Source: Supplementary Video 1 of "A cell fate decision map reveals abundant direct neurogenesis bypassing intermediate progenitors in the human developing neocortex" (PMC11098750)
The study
The authors film bRG cells, progenitors that have lost their connection to the ventricular surface, in slices of human fetal frontal cortex and in cerebral organoids. They describe the shape and behaviour of these cells and develop a live/fixed imaging method to identify the fate of their daughters.

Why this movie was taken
It is part of the basic live description of elongated bRG cells in fetal tissue (gestational weeks 14-18 for this part of the study; exact age of this sample not given). Slices 300 µm thick were infected with a GFP-coding retrovirus, so the bright signal (shown in grey) is GFP filling infected cells; it is not a fate marker. Single panel, untreated tissue. Spinning disk, 20x objective, maximum projection of an 80-100 µm stack. The printed clock runs from 00:00 to 14:45, read as hours:minutes, which fits about 15 min per frame. Scale bar 50 µm. The apical-basal orientation and which cell is the one of interest are not marked in the frames seen.

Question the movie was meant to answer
How do the cell body and processes of an elongated bRG cell behave over time in living fetal tissue?

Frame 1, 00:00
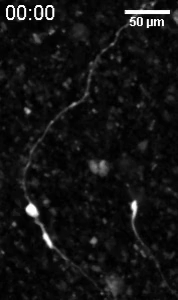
Basal radial glia are neural progenitors that have detached from the ventricular surface and populate the outer subventricular zone, where they supply many of the neurons of the expanded human cortex. Other work shows that many carry a long process toward the pia, some an apical-directed process, and some both. These fibres also guide migrating neurons. Their soma can jump rapidly along a process just before division, called mitotic somal translocation (PMC7467727). Simple retroviruses integrate in dividing cells, so GFP reveals progenitors or their recent progeny without telling us which. The experiment asks how soma and processes move over nearly 15 hours.

At the start, one cell is strikingly elongated and bipolar: its compact soma, roughly 15 µm long, extends a thin, gently winding fibre for more than 200 µm and, from the opposite pole, a second process that starts thick, then thins and can be followed for about 130 µm, shorter only as far as we can see it. The long fibre is probably basal. About 35 µm along the shorter process lies a spindle-shaped GFP-filled body, which could be a second cell, perhaps a sister or a neuron migrating on the fibre, or a local swelling; movement should help distinguish these. A neighbouring cell has a slim soma and one prominent process running the opposite way to the long fibre. Neither labelled cell shows a division here, and a single frame cannot reveal whether either soma is moving.

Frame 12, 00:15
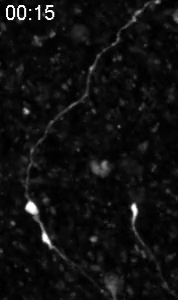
The spindle-shaped body on the shorter process is changing shape, while the elongated progenitor itself barely moves. In 15 minutes the body goes from a slim spindle to a lopsided wedge. It now bulges to one side, with a fibre running along its opposite flank and a short tip at its far end. This favours a separate cell lying against the process over a swelling within it. It could be a neuron using the fibre as a guide or a sister cell, but it has not clearly advanced, and the projection could overlap cells at different depths.

The progenitor's soma shifts only about 3 µm, of which local tissue movement can explain no more than about half, and it neither rounds up nor divides, so there is no sign of mitotic somal translocation. Its long fibre keeps its course and can be followed for well over 250 µm. The neighbouring soma lies slightly further toward its process, too small a step to call migration yet.

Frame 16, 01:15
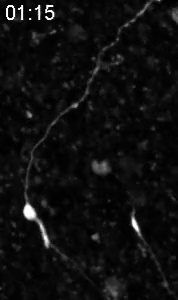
The filled body on the shorter process now looks more like a transient swelling of the progenitor's own process than a second cell. Instead of moving off intact, the bulge narrows over the hour and merges into a thick strand reaching back toward the soma, while the process beyond it stays thin. Cytoplasm or organelles redistributing inside the process could do this, so I would soften my earlier preference for a separate cell, although a closely apposed one flattening against the fibre remains possible. The soma becomes smoother and more teardrop-shaped but makes no jump and does not divide. Its long fibre persists but flexes, changing its bends by several micrometres.

The neighbouring cell is now clearly translocating, by about 15 µm along its prominent process. Its soma first lengthens forward, then the rear catches up, leaving a fine trailing process. That sequence resembles nucleokinesis, probably driven by microtubule motors and actomyosin, but does not distinguish a migrating neuron from a moving progenitor.

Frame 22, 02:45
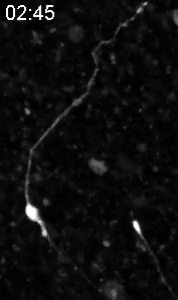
The progenitor is drawing the thick part of its shorter process back toward the soma. Its filled end holds its place for about half an hour, then retreats steadily, some 15 µm in all, and finishes as a blunt, knobbed stub lying beside the thin fibre, which still runs on past it. This now looks more like a retracting side branch, or cytoplasm being pulled in, than a swelling along the whole process. Actomyosin contraction and loss of microtubule support could drive it, though a small cell flattened against the fibre is not excluded.

The soma shifts only a few micrometres, without rounding up or dividing, so process remodelling here is uncoupled from somal translocation. The long fibre stays intact while its middle stretch straightens between sharper bends and a more distal stretch buckles, suggesting local tension or moving surroundings.

The neighbouring cell has nearly paused, advancing about 4 µm, mostly early. Movement followed by rest fits saltatory migration, but does not settle its identity.

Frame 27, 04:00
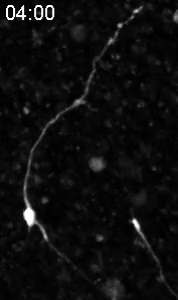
The progenitor is rebuilding its soma's lower pole. The cell body swings out of line with its shorter process and, late in the interval, puts out a small new tip from its free end, so the old process now leaves from the soma's side. The tip could be an exploratory protrusion, built by local actin growth, or the start of a new process. The soma shifts only about 5 µm away from the long fibre, without jumping, rounding up or dividing.

The knobbed stub did not keep retracting. It smooths within 15 minutes and tapers into the thin fibre, which makes my side-branch reading less likely and favours cytoplasm redistributing along one process.

The long fibre loses its sharp bends, suggesting tension has eased or surrounding tissue has shifted. Its mid-length swelling stays put and from 03:45 bears a fine twig, probably a filopodium-like side branch, though an overlapping process could look similar.

The neighbouring cell makes no net progress: it creeps forward until 03:30, then between 03:30 and 03:45 slips back about 6 µm and shortens while the tissue around it stays still. Its leading process and a faint trailing process both remain, so the soma may have been pulled rearward or lost its forward grip.

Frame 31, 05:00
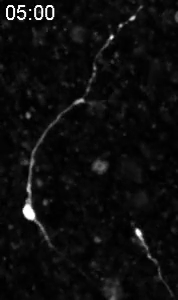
The progenitor abandons its new lower protrusion and restores a two-ended shape. The tip becomes a blunt lobe at 04:15 while a swelling appears at the base of the long fibre, and by 04:30 the soma has absorbed both. The tip was therefore a transient protrusion, not the start of a new process as I had suggested. Cortical contraction could have pushed cytoplasm both ways before the soma relaxed. The soma shifts about 5 µm toward the long fibre, realigning with its shorter process, without rounding up or dividing. This is too little to call somal translocation.

The distal long fibre becomes more beaded by 05:00, perhaps from cargo packets or local membrane tension; early damage is possible, but the fibre stays continuous. The earlier mid-length twig is lost soon after 04:00 and a distal spur appears only at 04:45, suggesting short-lived exploratory branches. At 05:00 the same mid-length swelling opens a broader, diffuse fan about 20 µm long. It resembles an actin-rich lamella, so this site can start branches more than once.

The neighbouring cell ends its pause: between 04:30 and 04:45 its soma stretches and advances roughly 10 µm, then compacts. Its leading process kinks, probably slackening as the soma moves up, which supports saltatory movement.

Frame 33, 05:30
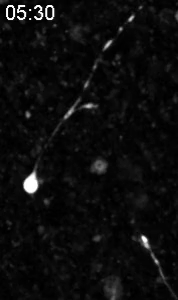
The progenitor makes its first real jump, very probably mitotic somal translocation toward the long, likely basal, fibre. By 05:15 the soma has stretched at both poles and its shorter process has already lost about two thirds of its GFP. In the next 15 minutes the soma moves about 30 µm while nearby tissue stays put, then rounds up with only a tiny nub where the shorter process left. A trace barely above background still follows the old course, so that process may have emptied into a very thin thread, though retraction is not excluded. Other work implicates ROCK and myosin II contractility in such jumps (PMC7467727). Rounding suggests mitotic entry, but no division is visible, and an interphase jump is not excluded.

The fibre loses its bow, straightens and thins near the soma, and its branch point is drawn somaward, suggesting tension. Its swellings coarsen; radial fibres elsewhere thin in mitosis to near invisibility except for varicosities (PMC5290330), so my early-damage reading looks less likely. The mid-length fan brightens and widens by 05:15, then narrows into a definite branch with a bulky tip, probably as cytoplasm redistributes.

The neighbour pauses, then advances about 10 µm, consistent with saltatory migration.

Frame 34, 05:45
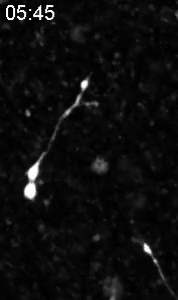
The progenitor divides, confirming that its jump was mitotic somal translocation. Within 15 minutes its rounded soma becomes two similarly sized bodies stacked along the fibre axis, still joined by a narrow, GFP-filled neck. The actomyosin ring has therefore probably closed across that axis, with abscission still to come. The cell was stretched only 30 minutes ago, so mitosis may have begun during the jump. The daughter nearer the long fibre inherits it, while its sister shows no clear process. This unequal inheritance does not by itself reveal their fates.

Roughly the distal 90 µm of the fibre disappears, and the remainder ends near a bright bulb with only a faint tip beyond. The GFP itself is mostly not lost: total signal beyond the fork falls by less than a tenth as it gathers in the bulb. That favours rapid withdrawal of cytoplasm toward the cell over breakage with loss of the distal piece, although a membrane thread too thin to see could remain. The proximal fibre also looks thicker and wavier. The side branch persists but thins.

The neighbour advances about 7 µm, leaving a faint trailing process.

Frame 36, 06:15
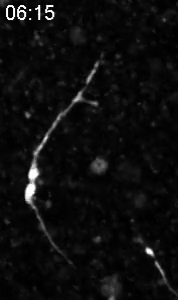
The daughters leave mitosis and rebuild bipolar shapes, still stacked in contact; GFP cannot tell whether abscission is complete. Within 15 minutes the lower sister, which had no clear process, gains one running about 60 µm away from the long fibre, reaching roughly 90 µm by 06:15. It follows the mother's faded shorter process to within a few micrometres. Cytoplasm refilling a process that stayed very thin through mitosis therefore looks more likely than new outgrowth, although regrowth along the same track is possible. Each daughter now has a radial-glia-like process, although a newborn neuron can also extend one, so their fates remain open.

The inherited fibre recovers only in part. Its bulb breaks into elongated swellings by 06:00, then smooths, and roughly 40 of the lost 90 µm become visible again as a dim tip, while total signal beyond the fork falls rather than rises. Cytoplasm is thus spreading within the short stretch it withdrew to, perhaps into an emptied remnant of the old fibre; retraction and regrowth are not excluded. The side branch persists.

The neighbour advances only about 5 µm and compacts.

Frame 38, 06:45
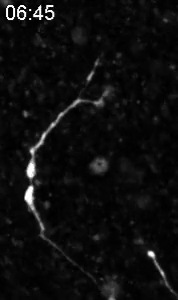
The upper daughter is remodelling its inherited fibre, building up the side branch as the original distal segment fades. The branch first swells into a broad, growth-cone-like tip by 06:30, then turns and extends roughly parallel to the original fibre, about doubling to 45 µm. Its GFP signal roughly triples while the distal segment loses nearly half. The gain exceeds that loss, so cytoplasm probably also arrives from the soma side, and the frames do not show material passing directly from one arm to the other. Meanwhile the original fibre thins to a barely visible strand just beyond the fork, isolating its distal swelling. This probably reflects actin-driven exploration backed by microtubules entering the branch, and may be a switch of leading process. The older segment could be pruned or could refill.

The sisters draw apart by about 10 µm, mostly after 06:30, with only a faint connection between them; abscission remains unresolved. The lower sister's process gains at least 30 µm by 06:30, then kinks sharply, with a thicker proximal stretch, perhaps from uneven tension. Two actively remodelling, bipolar daughters still do not reveal fate.

The neighbour nearly pauses and rounds up.

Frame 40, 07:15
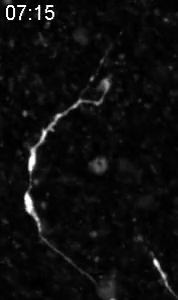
The sister cells are now actively moving apart, each towards its own process. Their bodies separate by roughly 18 µm in 30 minutes while nearby tissue stays still, and both contribute: the upper daughter elongates into the base of its inherited fibre, and the lower one shifts the opposite way as its kinked process straightens. This fits bipolar cells pulling on oppositely directed processes, probably using microtubule motors and actomyosin. A fine strand still spans the widening gap; it may be a stretched intercellular bridge or overlapping trailing processes, so abscission remains unresolved.

Ahead of the upper soma, the fibre thickens by 07:00 and sprouts short spikes by 07:15, suggesting cytoplasm moving forward and local actin protrusion. Its side branch keeps a bulky tip that pushes about 10 µm onward. The original distal segment reconnects visibly at 07:00, then thins into a longer, beaded strand, so it was not truly isolated at 06:45, though later pruning remains possible.

The neighbour rests until 07:00, then stretches and advances about 12 µm, another saltatory step.

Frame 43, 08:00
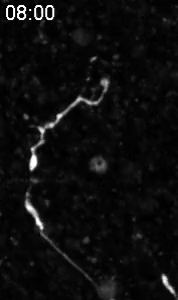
The lower daughter now reshapes while its sister rests, redistributing its cytoplasm along its process more than moving its body. Its soma stays plump until 07:30, then by 07:45 its contents spread into the thick base of its process, leaving a dim, tapering rear. By 08:00 the rear edge of the bright body and its overall GFP centre have both shifted about 9 µm away from its sister, but the brightest part has hardly advanced and a second bright region fills the process base. This could be the start of nucleokinesis into a dilation, probably powered by microtubule motors and rear actomyosin, but GFP does not show the nucleus; both neurons and progenitors can move this way.

The upper daughter stalls and compacts. Its fibre buckles into a zigzag with a lateral spike at one bend by 07:45, suggesting lost tension or sideways pulling by new protrusions. The strand between sisters fades further, which fits thinning or severing of a bridge, so abscission remains unresolved.

The original distal fibre breaks up into isolated beads, favouring pruning, although sub-visible continuity is possible. The side branch is now the dominant process, but its tip condenses into a knob and stops advancing.

The neighbour advances roughly 20 µm, mostly by 07:30, then slows.

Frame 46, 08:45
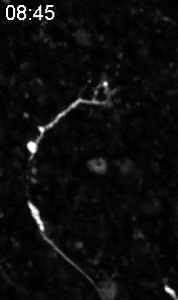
The upper daughter now takes over the separation, moving about 17 µm up its fibre in a stepwise, nucleokinesis-like advance. Its soma elongates by 08:15, pinches into a large front and small rear lobe by 08:30, then absorbs the rear and compacts. The fibre's proximal zigzag straightens as the soma advances, consistent with leading-process traction and rear contraction.

The lower daughter barely advances. A constriction separates its soma from a forward swelling until they rejoin at 08:45, so the filled process base was cytoplasm lying ahead of the cell body. The fine strand between sisters is now almost invisible, though abscission remains unproven.

The original distal fibre loses its outer beads by 08:15 and shrinks to a faint twig, strengthening the pruning interpretation. The side branch's knob opens into fine branches and a diffuse fan near its bend, resembling renewed growth-cone exploration rather than sustained extension. Neither daughter's fate is settled.

The neighbour advances about 10 µm and compacts.

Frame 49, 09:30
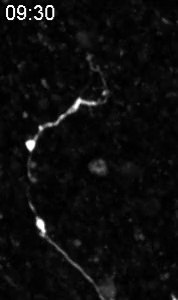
The upper daughter turns its side branch from exploration to a burst of outgrowth. By 09:00 its fan has become a broad growth-cone-like front roughly 30 µm further on. Advance then slows as the front branches and, by 09:30, narrows to a thin, kinked strand with a small knob, so it is not yet clear that the new length will hold. Actin protrusion probably led, with microtubules following along one path. The old knob withdraws toward the bend, and the original distal fibre nearly vanishes, supporting pruning and a switch of leading process. The soma stays put, but the fibre swells just before the fork. This could be a dilation preceding nucleokinesis, though none follows yet.

The lower daughter compacts from a spindle: its rear draws forward about 17 µm while its front barely moves, shifting its centre roughly 10 µm and leaving a fine trailing process. Rear contraction fits this pattern.

The strand between sisters becomes clearer, especially below the upper soma, so its earlier fading did not indicate severing; a bridge or overlapping trailing processes remain possible. Fates stay unresolved.

The neighbour advances almost out of view.

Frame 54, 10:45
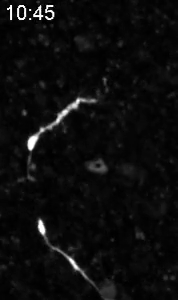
The daughters become visibly separate cells as their trailing ends behave independently. The strand between them opens into a gap: the upper daughter keeps its rear process, which puts out a side twig reaching about 30 µm by 10:15 before shortening, while the lower daughter withdraws its own rear process by 10:30. This favours completed abscission with facing trailing processes, although a residual bridge too thin to see remains possible.

The upper daughter loses its recent outgrowth: the tip forks, fades behind a terminal knob by 10:00, then leaves a short beaded remnant. Failed adhesion or microtubule support could explain this retraction. The dilation before the fork broadens and spreads somaward, while the soma elongates and advances only about 3-5 µm, so the dilation has not yet led to nucleokinesis.

The lower daughter's soma barely moves, but a swelling travels about 25 µm somaward along its process, slowing after 10:15, probably cytoplasm or organelles moving retrogradely. Neither daughter rounds up, and their fates stay unresolved. The neighbour leaves view.

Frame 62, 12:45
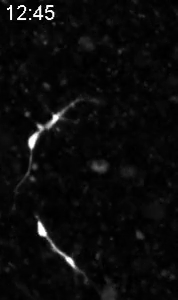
The upper daughter shifts its growth to the opposite end, turning what I called a trailing process into an advancing one. The forked tip of this process persists until 12:00, then by 12:15 becomes a single smooth strand, and by 12:45 the stretch beyond its bend has roughly doubled in length. Microtubules probably consolidated one branch. The strand passes beside its sister without rejoining it, which supports two separate cells.

Meanwhile its older fibre weakens. The dilation draws about 12 µm closer to the soma and condenses into a compact knot about 40 µm from it by 12:00, fine protrusions sprout from the knot and from a node nearer the soma, and the distal fibre dims while the soma stays bright. This suggests cytoplasm withdrawing and local actin-driven branching. The soma barely moves, so nucleokinesis into the dilation looks less likely.

The lower daughter also stays put and regrows only a short rear tip. Its swelling stops travelling and enlarges, while the distal process thins beyond a hooked stretch after 12:00, suggesting partial retraction. Neither cell divides, and polarity this flexible leaves their fates open.

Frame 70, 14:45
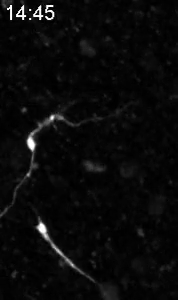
The upper daughter is rerouting its fibre again: a fine sprout at its knot lengthens steadily from roughly 30 to about 100 µm, close to 45 µm per hour until 14:15, then stalls, while the older distal branch beyond the knot fades to a faint stub. The knot dims to about two thirds as the new branch's base thickens by 14:30, so cytoplasm is probably being redirected into it, with microtubules stabilising the winning path. My withdrawal reading at 12:45 therefore captured only part of this change. The opposite process also extends out of view and around 14:00 bears a side twig that fades again by the end, while the soma compacts but barely moves, leaving a long bipolar cell.

The lower daughter's swelling spreads into its process, which becomes smooth and thick near the soma. Its soma puts out short lateral points around 13:30 and then smooths. Its hooked distal stretch straightens by about 13:45 and the fibre remains, weakening my retraction interpretation. Its thin rear process lengthens modestly.

Neither daughter divides again. Both end bipolar, with processes changing much more than soma position, and GFP and shape alone leave their fates unresolved.

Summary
Radial glia-like progenitors extend long processes that the soma can move along, and division redistributes these processes between daughters. For the first five hours the elongated, bipolar cell, probably a basal radial glial cell, held its soma almost still while it reshaped its shorter process and grew transient tips and twigs. By 05:15 that process had lost most of its GFP and a side branch was opening on the long fibre. Between about 05:15 and 05:30 the soma jumped about 30 µm toward the long fibre and rounded up. By 05:45 it had divided across the fibre axis, which supports mitotic somal translocation, probably driven by actomyosin.

The upper daughter inherited the long fibre with its side branch; the fibre's distal contents had drawn back into a bulb near the fork. Its sister showed a process of about 60 µm by 06:00. The daughters then moved apart in alternating steps and had visibly separate trailing ends by 10:45. Afterwards their somata stayed nearly still. The upper daughter replaced its distal fibre and extended an opposite process, and both cells ended bipolar. A neighbouring cell migrated the other way in saltatory steps, with one brief slip backward, until it left view.

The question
The movie answers this clearly for one cell, but only partly for the cell type. The soma rests for hours, jumps once just before dividing, and does not jump that far again in either daughter. Processes change throughout: they persist, thin, bead, branch, retract and regrow. Frames 00:00 and 04:00 show a stable soma with changing processes, 05:15–05:45 the jump and division, 06:15 two bipolar daughters, 08:45 their separation, and 14:45 the rerouted upper fibre. Orientation is unmarked, so I cannot say whether the jump was basal. GFP and shape support, but do not prove, radial glial identity, and leave daughter fates unknown.

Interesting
First, the lower daughter's process reappears within about 3 µm of the mother's faded one for most of its length, and a trace near the detection limit marked that course during mitosis. It may have survived as a very thin thread, or regrown along an existing track. I favour survival, with moderate confidence. Membrane-targeted GFP, imaged every minute or two through mitosis, would distinguish them.

Second, the branch that becomes the upper daughter's dominant process is begun by the mother, as a fan at 05:00, before the jump. It arises at the same swelling that bore a brief twig at 03:45–04:00. The mother may hold a marked branching site and pass the branch on, so a daughter's new leading process could be prepared before division. Confidence is low, from one case. Labelling microtubule plus ends and actin, and mapping branch sites across many divisions, would test it.

Third, the upper daughter grows its trailing process from about 12:15 while rerouting its fibre. Its polarity may be unsettled for hours after division, in a progenitor or a newborn neuron. The growth is clear, its meaning uncertain. Tracking centrosome position, then staining the same cells for SOX2, EOMES and NEUN, would link polarity to fate.

